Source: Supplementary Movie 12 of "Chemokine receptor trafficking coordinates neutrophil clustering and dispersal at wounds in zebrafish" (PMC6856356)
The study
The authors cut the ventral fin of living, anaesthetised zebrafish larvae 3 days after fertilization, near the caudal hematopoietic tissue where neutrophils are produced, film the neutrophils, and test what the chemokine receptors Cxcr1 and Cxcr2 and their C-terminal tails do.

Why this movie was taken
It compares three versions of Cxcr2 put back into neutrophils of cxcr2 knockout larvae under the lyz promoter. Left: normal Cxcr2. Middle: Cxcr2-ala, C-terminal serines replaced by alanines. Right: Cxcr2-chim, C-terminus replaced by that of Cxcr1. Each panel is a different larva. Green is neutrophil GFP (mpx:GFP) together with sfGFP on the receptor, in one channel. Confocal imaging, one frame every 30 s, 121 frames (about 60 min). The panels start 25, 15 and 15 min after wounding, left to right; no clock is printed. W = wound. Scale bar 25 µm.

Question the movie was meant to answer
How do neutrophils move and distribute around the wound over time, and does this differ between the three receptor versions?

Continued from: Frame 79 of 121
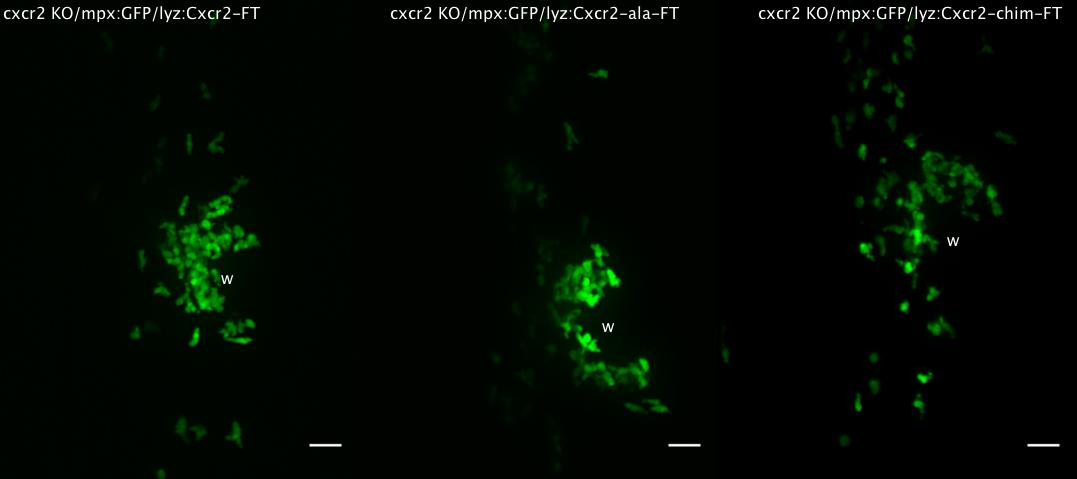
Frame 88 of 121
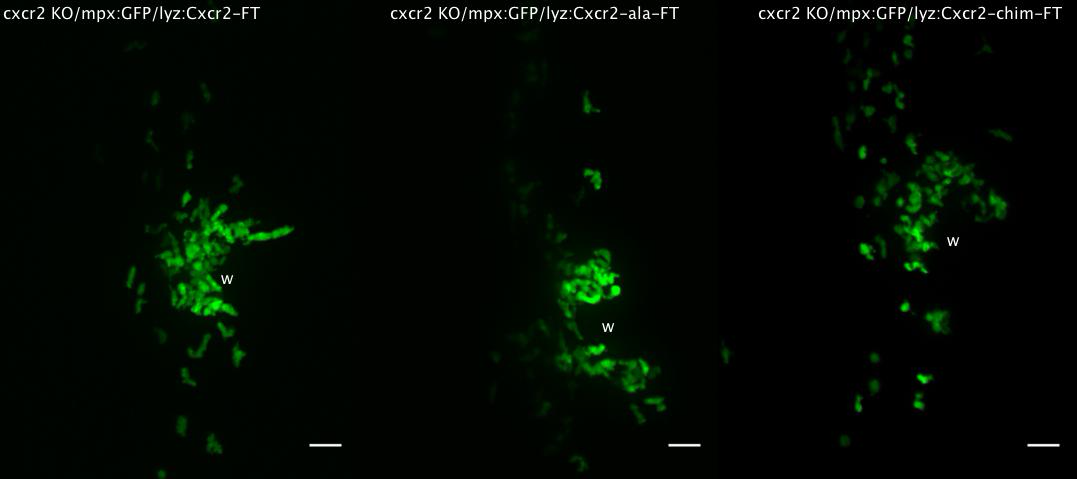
Neutrophils with normal Cxcr2 start to stretch and spill outward from a core that still draws recruits. At its outer edge, a few cells bunch and then surge about 30 µm along one side of the wound within 90 seconds, forming a thin file whose leading cell or cells have nearly separated. The tail briefly reconnects, then some of its cells detach and move up to 20 µm away, while a distant neutrophil crawls about 27 µm toward the cluster. This is the clearest outward movement so far, perhaps reflecting waning retention, but earlier projecting cells returned.

Cxcr2-ala neutrophils round up into a tight knot in one group as the bright bridge disappears, leaving only a thin, dim link between the two groups. Two distant cells move roughly 20–35 µm closer, so recruitment and retention both continue.

Cxcr2-chim neutrophils elongate along the arch, then regather into a clump at its outer end. Their column tightens and loosens again, without lasting redistribution, and many distant cells stay nearly still.

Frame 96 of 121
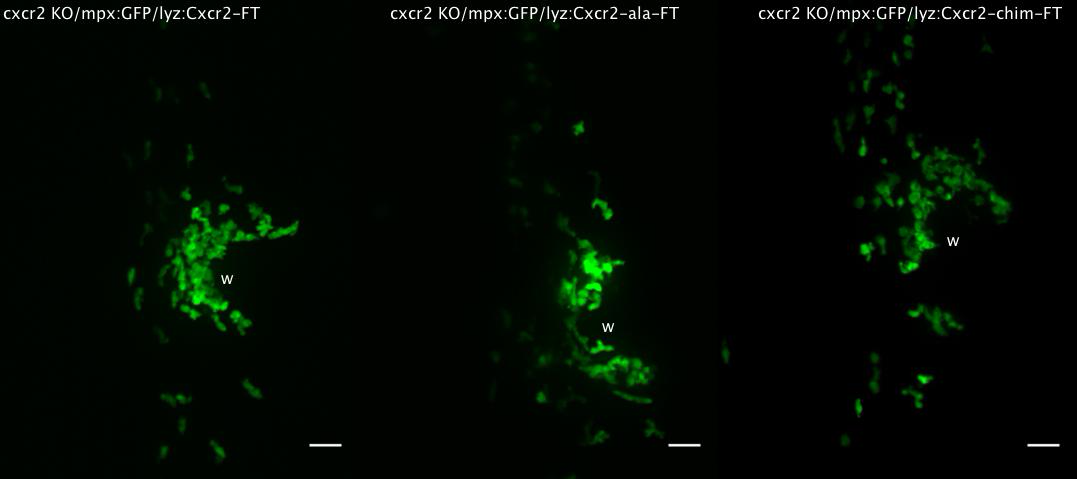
Neutrophils with normal Cxcr2 now move both away from and toward the cluster. One cell that left the tail keeps crawling along the fin and ends about 30 µm farther out after four minutes without turning back. Another, which had been approaching from farther out, turns round short of the tail and moves about 20 µm away. Nearer tail cells rejoin the core's edge, and the outward file breaks up and reconnects but keeps its position, so its surge has stopped. The core spreads into a crescent around the wound. One departure and one reversal suggest that attraction is uneven, perhaps locally waning, but do not amount to dispersal of the cluster.

Cxcr2-ala neutrophils still gather around two centres. Two outlying cells move about 20 µm closer, while a bright cell hooks out of the tight knot and is drawn back as the knot becomes two-lobed. The dim link persists; one cell beyond the second group drifts outward.

A separate Cxcr2-chim cell crawls in to join the arch. Below the column, an isolated cell and a small clump merge into a chain without reaching it, while many distant cells remain nearly still.

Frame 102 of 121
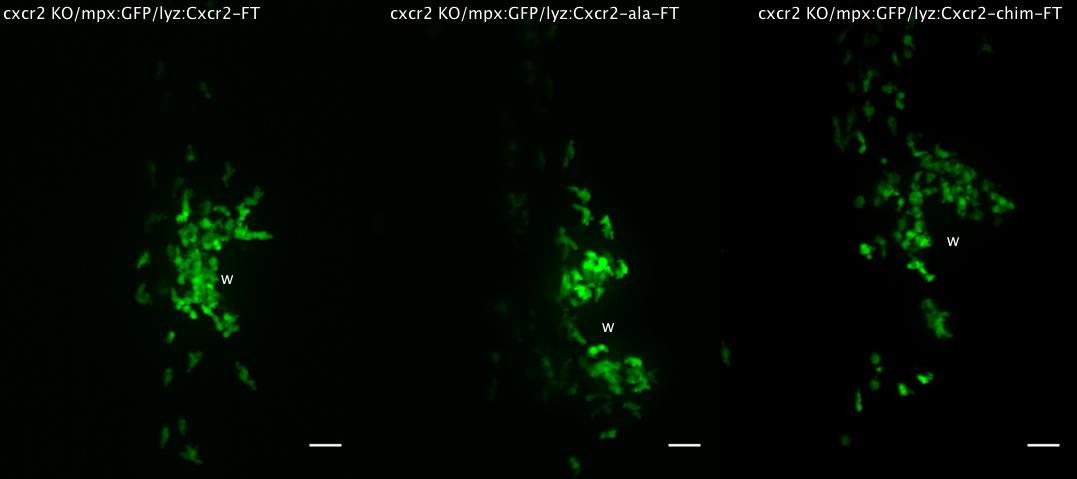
Neutrophils with normal Cxcr2 swing back toward retention, so the outward movements I described were not sustained. The outward file's tip pulls back about 20 µm in three minutes, at a fairly steady pace, and its cells end as a forked, shorter projection, while the near tail closes up against the core. Beyond it, a touching pair separates and both cells crawl toward the wound, one by roughly 30 µm. The tail cell I described as leaving also turns and edges back. Wound or neutrophil-derived cues probably still reach these cells, so excursions and returns coexist.

Cxcr2-ala neutrophils keep both centres. Distant cells move about 10–20 µm toward the knot, which pulls in its projections, and the second group compacts into two lobes as the link between groups fades and fragments. Retention without the tail serines therefore persists.

Cxcr2-chim neutrophils stay spread along the arch. The chain below the column contracts and turns toward it while the column's tip extends down, narrowing the gap without closing it.

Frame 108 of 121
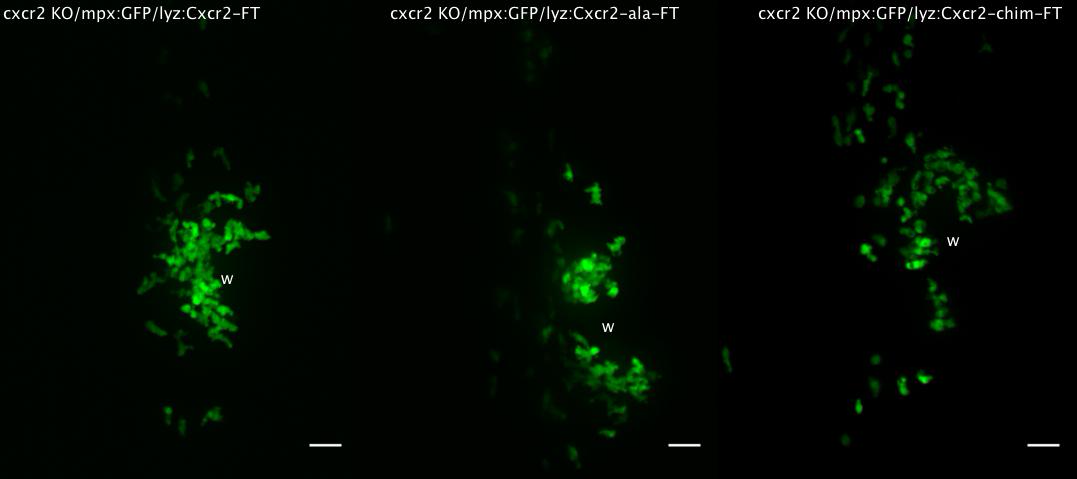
Neutrophils with normal Cxcr2 are drawn back into the cluster again, so the outward movements look increasingly like temporary excursions. Two elongated cells beyond the tail crawl inward and join the core's edge, one covering about 25 µm in roughly two minutes. More distant cells advance about 15–35 µm toward the wound. One prong of the outward fork detaches and bends back toward the body while the other stays extended, and one body-side cell drifts slightly away. Attractant probably still reaches these cells more than an hour after wounding.

Cxcr2-ala neutrophils beyond the knot crawl in and fuse visually with it; the knot stretches, then rounds up. The link between groups almost disappears, and the second group's lobes blend into one irregular band. Two separate centres therefore persist.

Cxcr2-chim neutrophils in the chain below the column elongate and nearly bridge the gap, then shorten, leaving a narrow break. Their arch opens into a hollow band, so they still gather along the margin without a packed core.

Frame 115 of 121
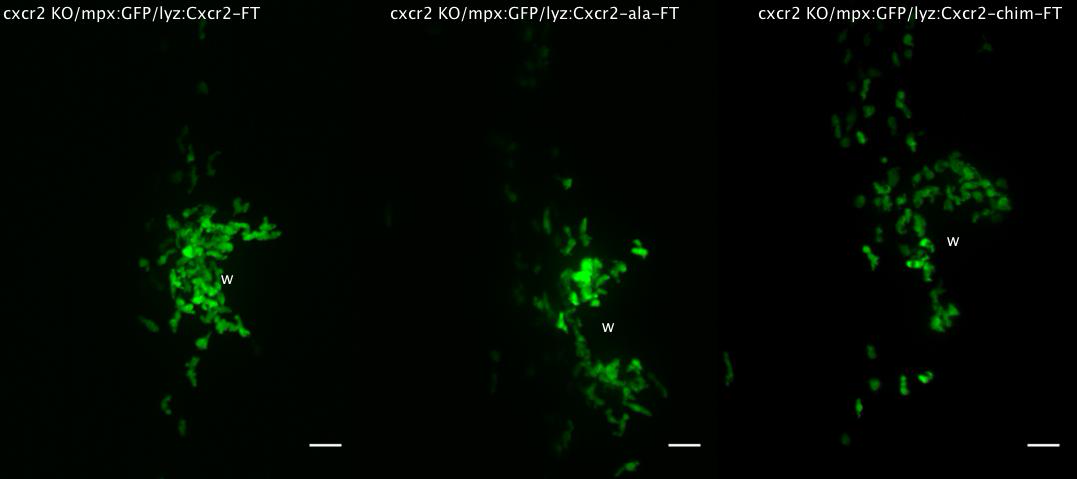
Cxcr2-ala neutrophils again migrate between their two centres. A bright cell at the inner end of the second group crawls about 30 µm along the body side of the wound, mostly within 90 seconds, and nearly reaches the knot, with stretched cells behind it restoring the link I described as almost gone. Others home in from farther along the fin: a branched profile lengthens, separates into two cells and approaches the knot by about 30 µm. Yet a profile at the knot's outer edge separates into two cells and drifts roughly 15–20 µm outward, and the second group loosens. Both centres therefore gain, hold and release cells, perhaps as competing attractant sources.

Neutrophils with normal Cxcr2 still converge: recruits advance about 35 µm into a file leading to the core, and the detached prong rejoins the core's edge. The remaining outward projection persists, so net dispersal is still not evident.

Cxcr2-chim neutrophils below the column round into a clump, then extend upward and narrow the gap. Their arch fills in without forming a dense core, while distant cells barely move.

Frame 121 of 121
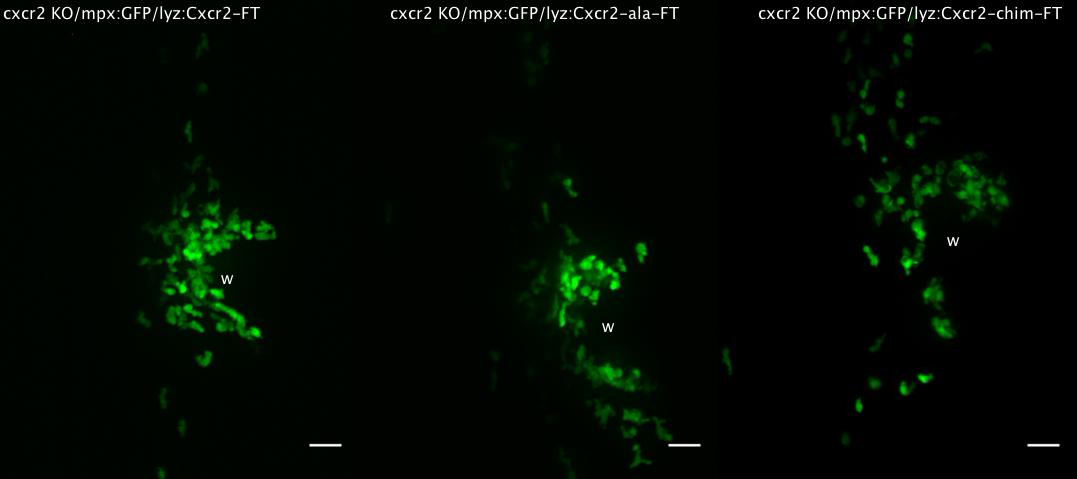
Neutrophils with normal Cxcr2 loosen inside their cluster while recruits still arrive, so the movie ends, about 85 minutes after wounding, without net dispersal; they now cover nearly twice the area near the wound that they did at the start. Two cells below the core join into a stretched file; within three minutes the front part enters the core and one cell stays behind. The cluster's middle thins, and cells line up along the lower wound edge, leaving two arms around the wound, perhaps as retention weakens locally.

Cxcr2-ala neutrophils open their knot into distinguishable cells, although others still join it. The link breaks again, and the second group spreads outward, splitting into a band near the wound and scattered cells beyond.

Cxcr2-chim neutrophils bunch at the arch's outer end. One cell leaves the column's tip, crosses the gap in about 90 seconds and merges with the clump below; the gap then reopens as the clump divides.

All three versions therefore permit migration to the wound; cells end in two arms with normal Cxcr2, two loosened groups with Cxcr2-ala and a marginal arch with Cxcr2-chim. With one larva each, tail-dependent signalling remains a plausible cause, not a demonstrated one.

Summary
Damaged tissue and probably neutrophils already at the wound supply attractants. Neutrophils sense them through receptors including Cxcr2 and crawl in, then stay, circulate locally or leave. Receptor tails normally help control signal shut-off and internalization.

With normal Cxcr2, a packed cluster at 0 min (25 min after wounding) opened within minutes into a looser aggregate that kept gaining cells: cell-covered area within 50 µm of the wound nearly doubled in the hour. One arm surged about 30 µm along the wound edge at 43 min, held, then pulled back about 20 µm by 50 min; the one tail cell clearly leaving also turned back. By 60 min two arms flanked the wound.

Cxcr2-ala neutrophils (starting 15 min after wounding) kept two centres, which repeatedly loosened, regathered and exchanged cells; in the last minutes one group spread outward. Cxcr2-chim neutrophils formed a marginal band by 9 min and an arch by about 14 min, whose outer end roughly doubled in area between 26 and 60 min. This larva drifted 20–30 µm as a whole in the first 30 min, so small early movements there are not all crawling.

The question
Partly answered. All three versions allowed recruitment and local movement in both directions, without net dispersal from the wound as a whole. Distribution differed: one central aggregate spreading into a crescent with normal Cxcr2 (frames 1, 42, 96, 121), two centres with Cxcr2-ala (1, 42, 96, 121), and a marginal arch plus a still, distant population with Cxcr2-chim (19, 42, 96, 121). The late patterns partly converge, since all three wrap the wound. One larva each, different wound shapes and a 10-minute offset prevent attributing differences to the receptors. Companion movies reinforce this: a second Cxcr2-chim larva (Movie 10) packs into one knot, so the arch is not fixed by that receptor. An unrescued Cxcr2 knockout (Movie 8) forms one tight knot that does not reopen in its two hours, so the opening seen with normal Cxcr2 may depend on Cxcr2. The shared channel hides receptor trafficking here. Tracking across many larvae is needed.

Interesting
1. Cxcr2-ala neutrophils crossed between their two centres in both directions (frames 42, 53, 64, 115), one drawing back before it joined. The centres could be competing attractant sources, or simply reflect wound shape. The exchange is fairly certain, the cause is not. Test: standardized wounds, chemokine or calcium reporters, and photoconversion of one group.

2. Distant Cxcr2-chim neutrophils stayed still while others gathered. After frame 60, about 90% of cell profiles more than 75 µm from the wound kept their place over 5 min, against about a third with normal Cxcr2 and a seventh with Cxcr2-ala; still cells also appear in the second Cxcr2-chim larva. They may be beyond the gradient, poorly responsive or expressing little receptor. The stillness is clear, its link to the tail unproven. Test: track cells by distance, measure receptor in a separate channel, and present a local Cxcl8 source.

3. Normal-Cxcr2 neutrophils spread into arms along the wound margin while the total near the wound kept rising, and outward-moving cells returned (frames 88–108). Opening of a cluster can therefore be redistribution rather than departure. I am moderately confident, because crowded cells cannot be followed individually. Test: photoconvert cluster cells, film for several hours, and block Cxcr2 acutely once the cluster has formed.

